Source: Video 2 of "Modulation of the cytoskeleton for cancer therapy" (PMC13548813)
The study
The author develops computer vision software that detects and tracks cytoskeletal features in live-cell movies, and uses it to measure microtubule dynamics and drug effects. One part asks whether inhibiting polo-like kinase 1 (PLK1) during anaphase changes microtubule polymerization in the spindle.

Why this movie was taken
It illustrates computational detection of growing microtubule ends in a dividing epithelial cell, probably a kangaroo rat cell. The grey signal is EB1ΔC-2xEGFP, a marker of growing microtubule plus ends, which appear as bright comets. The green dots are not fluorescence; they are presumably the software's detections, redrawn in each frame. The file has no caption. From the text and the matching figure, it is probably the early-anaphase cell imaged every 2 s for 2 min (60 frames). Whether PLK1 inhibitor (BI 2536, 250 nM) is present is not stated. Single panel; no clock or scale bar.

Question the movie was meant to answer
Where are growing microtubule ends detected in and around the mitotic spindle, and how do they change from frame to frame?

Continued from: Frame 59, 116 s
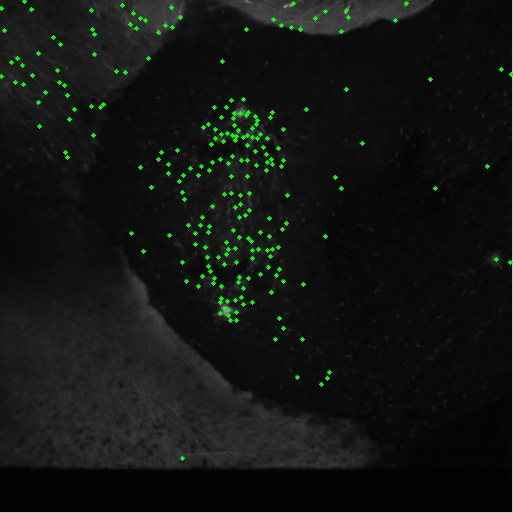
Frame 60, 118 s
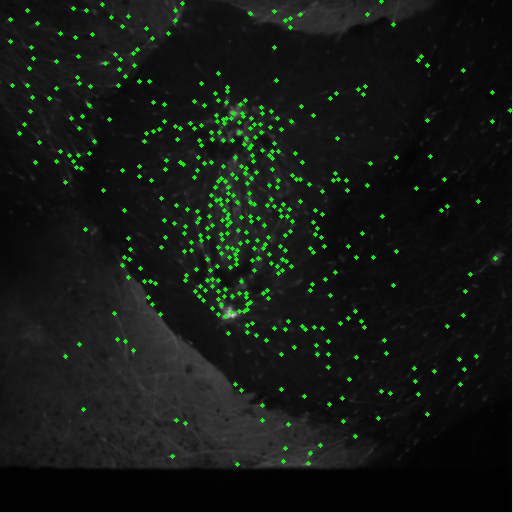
The asters and midzone show no sign of a late burst of growth, even though detected ends roughly double at 118 s. The increase appears throughout the dividing cell and in all its neighbours, and separate cells are unlikely to start polymerizing together within two seconds. The ends also do not continue from those at 116 s. They match those at 0 s, and both asters and neighbours place many of them about one growth step behind, nearer their minus ends. The poles and cell borders likewise return to their 0 s positions. This image was therefore probably recorded just before 0 s and placed last, so it shows neither nucleation nor rescue (the switch from shrinkage to growth), and no spindle movement.

Taken as an early view, it is a fuller sample of growth: ends fan from both poles far into the cytoplasm, lie along the cortex beside the lower chromatids and fill several axial tracks at the equator. The chromatid masses are largely spared and no furrow is visible.

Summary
In this apparent anaphase cell, microtubules probably anchored near two poles grow at their plus ends, which EB1ΔC-2xEGFP marks only during growth. Most astral ends that can be followed move outward, by about 1% of the pole-to-pole distance every two seconds, and some growth streaks continue for tens of seconds. In the midzone, ends beside each chromatid mass grow toward the equator, so the two half-spindles send plus ends toward each other. Midzone ends line recurring axial tracks (58–62, 88–96, 110 s), suggesting persistent bundles with turning-over ends. The chromatid masses stayed largely spared and kept their distance from the poles. Through 116 s pole spacing changed by only about 2% and no furrow appeared, although the spindle axis slowly turned by two to three degrees. The 118 s frame was probably recorded just before 0 s and placed last.

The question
Partly. Growing ends are detected around both poles, along midzone tracks, around the chromatid masses and out to the cortex. Those beyond the flank opposite the bright cells lie in dim neighbours, where ends mostly advance toward the dividing cell. Sparse astral ends are easiest to follow: most step outward, with some stalling or vanishing (8–18, 86–96, 106–116 s). In the midzone most pairings are uncertain, but the ends that can be followed travel from each chromatid mass toward the equator. Total detections fall by nearly half between 0 and 116 s, in the neighbours as well, while undotted comets persist. Counts therefore do not measure polymerization; photobleaching may contribute. The 118 s frame should not be used as an endpoint. Without scale, treatment status or a control, no PLK1 effect can be judged.

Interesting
First, neither the poles nor the chromatids separate measurably through 116 s despite vigorous growth. In PtK2 cells, chromosomes move poleward at about 0.9 µm/min early in anaphase, and blocking PLK1 stops spindle elongation but not that movement (PMC1853238). The chromatids here may already have finished most of their poleward travel. Missing elongation would fit PLK1 inhibition, but untreated spindles in that study took about 6.6 min to reach half of it, so two minutes cannot decide. I am confident of the steadiness, not the cause. Label DNA and poles, and compare treated and control cells over longer recordings.

Second, growth converges on the equator, both in the midzone and beside it (50–56, 74, 82, 106 s). Few followed ends travel far past it, so any overlap between ends from the two sides is probably narrow. This may help prepare a furrow site. I am fairly confident of the direction, but not of the overlap or its function, because minus ends are unseen. Track comets in 3D at faster intervals, with PRC1 marking antiparallel overlaps and active RhoA marking the cortex.

Third, ends near the border beside the lower chromatids repeatedly vanish (38, 66, 80, about 100–106 s). Cortical contact may trigger catastrophe or pausing; confidence is low because detections lapse. Co-image tubulin and membrane, and compare growth lifetimes at this border with those at other margins.

